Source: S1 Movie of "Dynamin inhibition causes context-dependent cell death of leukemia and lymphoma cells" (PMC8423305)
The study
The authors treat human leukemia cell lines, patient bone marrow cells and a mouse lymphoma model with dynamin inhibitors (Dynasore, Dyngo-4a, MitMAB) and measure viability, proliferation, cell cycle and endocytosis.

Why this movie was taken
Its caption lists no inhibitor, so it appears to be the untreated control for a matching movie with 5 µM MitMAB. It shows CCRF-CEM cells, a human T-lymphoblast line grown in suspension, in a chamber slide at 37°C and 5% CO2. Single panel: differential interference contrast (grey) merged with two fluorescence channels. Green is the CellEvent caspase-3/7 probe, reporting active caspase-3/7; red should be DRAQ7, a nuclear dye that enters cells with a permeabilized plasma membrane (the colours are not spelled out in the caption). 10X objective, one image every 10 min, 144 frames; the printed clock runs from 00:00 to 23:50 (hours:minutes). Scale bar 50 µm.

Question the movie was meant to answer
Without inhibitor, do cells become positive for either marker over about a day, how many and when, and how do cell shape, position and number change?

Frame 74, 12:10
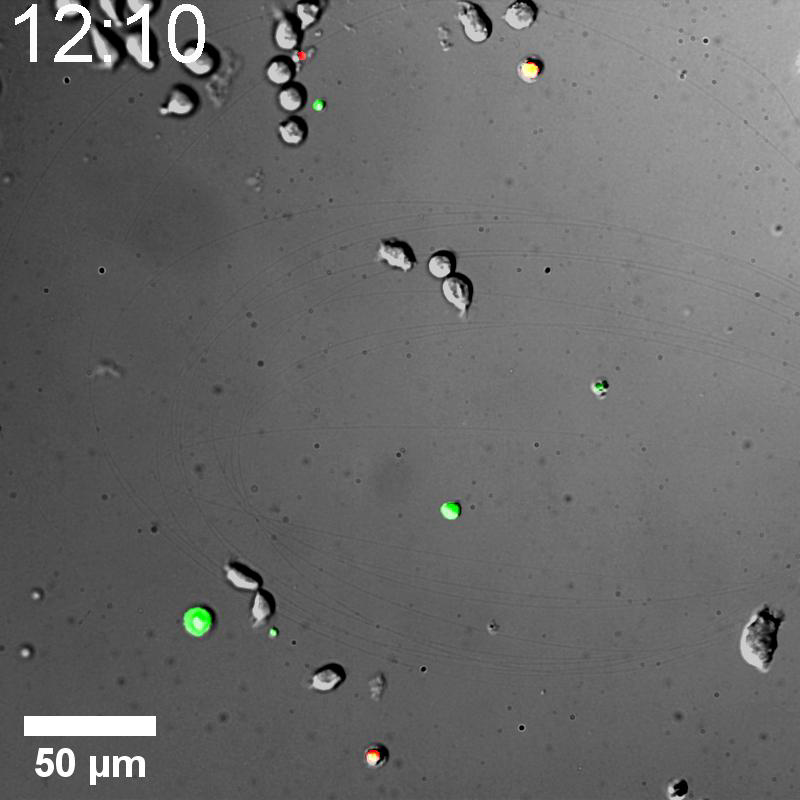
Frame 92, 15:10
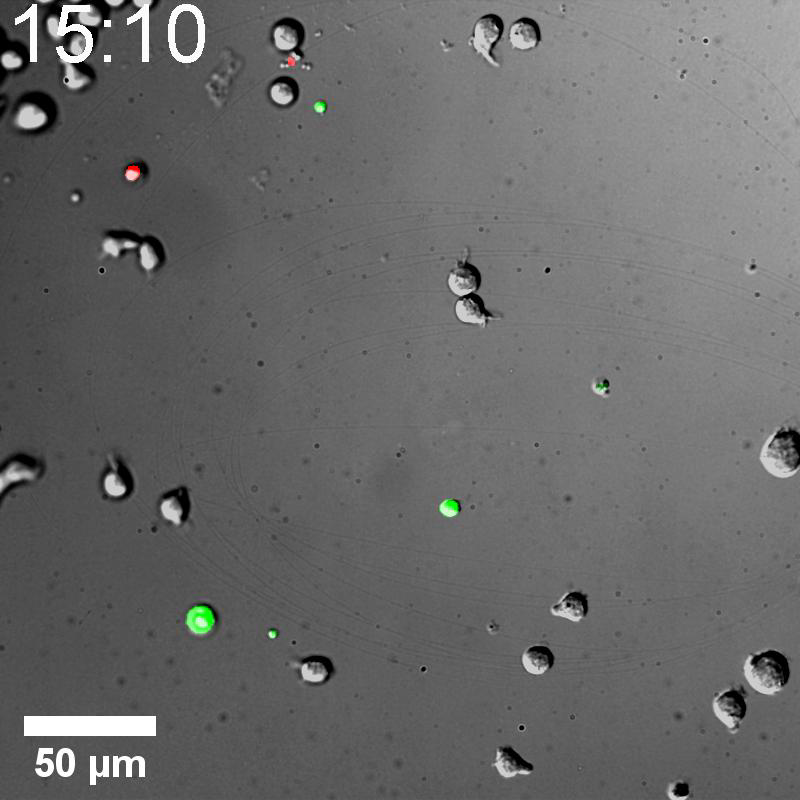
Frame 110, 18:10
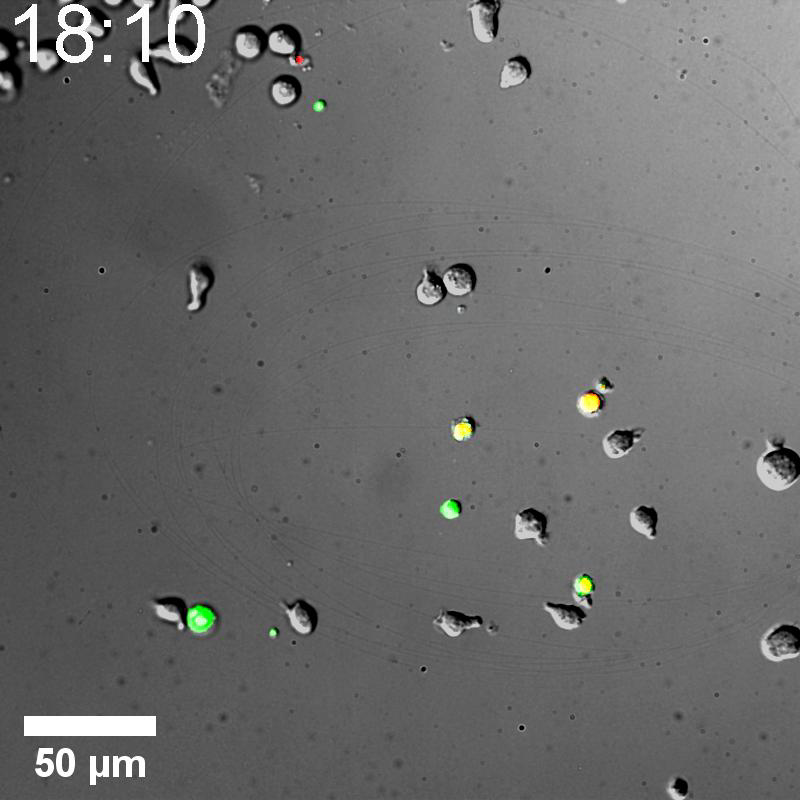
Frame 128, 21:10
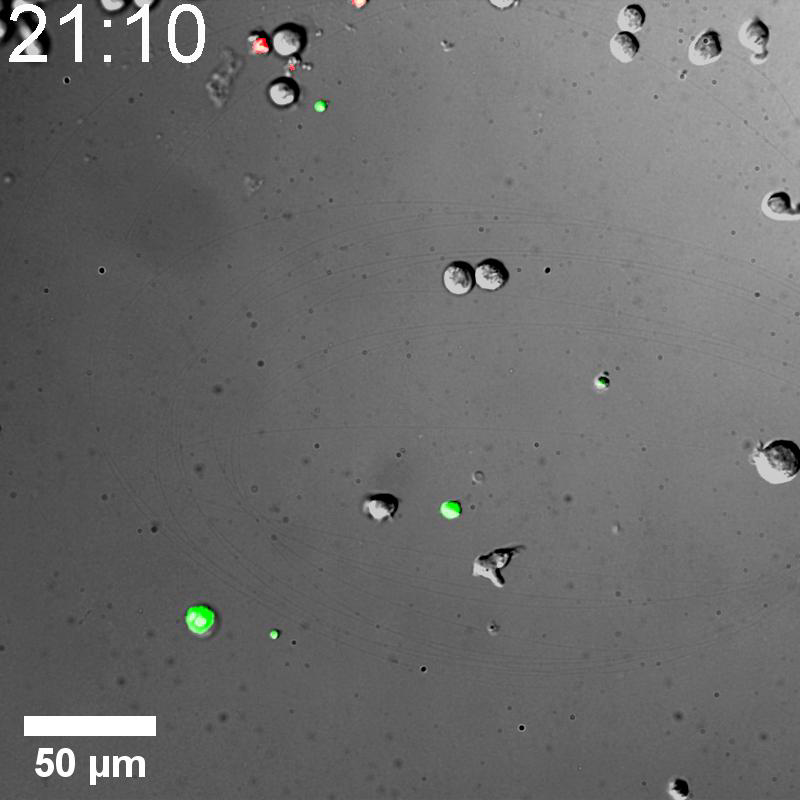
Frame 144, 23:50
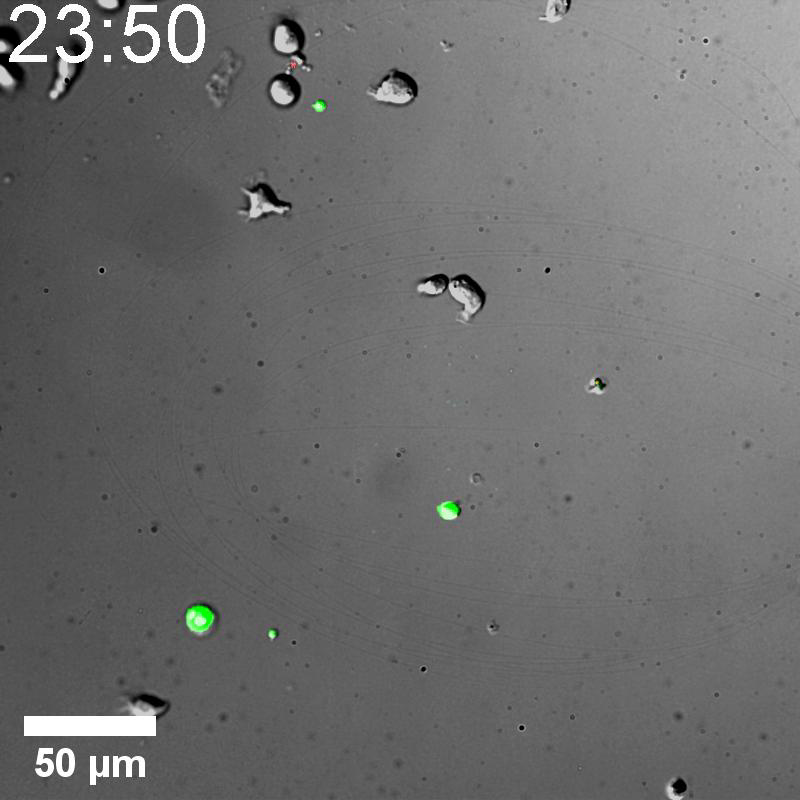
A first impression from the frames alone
Two unmarked cells stay round and in place for at least ten hours beside DRAQ7-positive remains. Seen: two round, unmarked cells sit at almost the same site in every sampled frame from about 13:30 to 23:50, and probably from 12:10. Other unmarked cells bend, grow tails and leave within a few frames. These two keep a round outline, do not visibly divide and gain neither marker. The notes do not describe them. Inference: they could be firmly attached resting cells, cells stalled in a rounded or mitosis-like state, cells held by contact with the remains, or cells that died without caspase activity or membrane rupture. The last option matters because the assay would score them as alive.

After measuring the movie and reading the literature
Two stationary cells are alive, not hidden deaths
Two leukemia cells (2 of 2) that seem to sit round and still for half a day are living cells that push out and retract protrusions between the sampled pictures; why they stay in place was not tested.

What could not be tested comes first: the movie has no membrane, DNA or viability label, so neither the cause of staying nor a tether can be shown.

The first reader saw two unmarked cells beside DRAQ7-positive remains, apparently round and fixed from about 12-13 h on, and feared uncounted deaths. Every 10-min frame shows that persistence is real for 2 of 2 cells. The lower cell is one unbroken 12.2 h track; the upper is found at its place in 63 of 63 frames from 82. Neither is replaced, divides or gains colour.

Constant roundness is wrong for the upper cell and half right for the lower. By eye, the upper shows a lobe, tail or elongation in about 19 of 63 frames, the lower in 7 of 63. The lower showed none between frames 82 and 108, 4.5 hours, before sending out tails at 109, 114, 119, 129, 135, 138 and 143. The annulus test supports most lower events but also flags neighbours, and a second automated test failed. New protrusions late in the movie argue against death and mitotic arrest. Texture did not separate live from dead, and area growth is weak evidence because one dead control also grew.

Why they stay is inference. For the lower cell, ordinary adhesion suffices: another pair sits still with no remains, and one of them divides at about frame 131. For the upper cell a stalk to the beads and a steady distance (24.1 +/- 1.9 px) suggest a tether, but the remains hardly co-move with it (r=0.36 in y, -0.07 in x). This is one cell in one movie. In the THP-1 control, clumps round red debris still travel.

Long static unmarked tracks are commoner with MitMAB (8 against 2). Whether those cells protrude is unresolved.

The source paper uses the movie for death timing only. Fig 5A shows the pair without comment; its control panels labelled 8, 12 and 24 h best match movie times 23:50, 07:50 and 11:50, apparently a label mix-up. Round, slow cells among polarized leukemia cells are already described (PMC7010256). The hidden-death reading is rejected; an ordinary behaviour and one anecdotal, untested tether remain.

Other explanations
1) Marker-negative death: about 0.03. Against: protrusions to frames 143-144. Texture does not decide: lower-cell correlation 0.887 at radius 7 px against 0.955, 0.955, 0.903 in three caspase-positive bodies, equal to the dead cell at radius 12 (0.948 vs 0.950). For: lower was round for 4.5 h.
2) Mitotic arrest: about 0.03. Against: protrusions, no division in 10-12 h; 1 real division nearby finishes between frames 130 and 132. No DNA label.
3) Replacement by other cells: under 0.02.
4) Ordinary adhesion or resting state: lower about 0.85, upper about 0.45. Supported by the static pair without remains.
5) Phototoxicity or late slowing: untested; other cells still cross the field late.
6) Sampling: sparse frames made the upper cell look constantly round.

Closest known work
Nearest: PMC7010256 (passages read): CLL time-lapse with a mix of spontaneously polarized (10-38%) and round cells, round ones moving less. Same: round, barely moving leukemia cells. Differs: B-CLL, 3 h, no remains. PMC2928276 (passages read): T cells with multiple lamellipodia and inhibited migration after TCR stimulus, up to 2 h. PMC7480589 (passages read): live lymphocytes carrying PS-positive vesicles; snapshots, no effect on movement. PMC7349263 (opened): ALL motility tracking, no immobile cells in the passages found. PMC4490561 (abstract only): beaded apoptotic membranes. Left as new: only the untested anecdote of one live cell that may be held by apoptotic remains.

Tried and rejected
Texture as a life test: overlaps with dead cells; S2 static cells range 0.78-0.96. Nearest-neighbour track of upper cell: jumped near frame 105, replaced by fixed-site detection. Upper eccentricity and area: contaminated by remains. Dead-cell controls in a check: wrong coordinates, discarded. Co-movement: weak. Outline protrusion test: failed its positive control and flagged fixed knobs and floor marks in S2, so my earlier statement that 6 S2 static cells make no protrusions is withdrawn; by eye none was seen in 14 sampled frames per cell, which would also miss rare events. Growth as proof of life: downgraded. Checks failed or gave no output. S2 lead only: unmarked detections with eccentricity above 0.6, 20% against 55%; cell-frames in long tracks 15.3% against 4.5%; one field per condition.

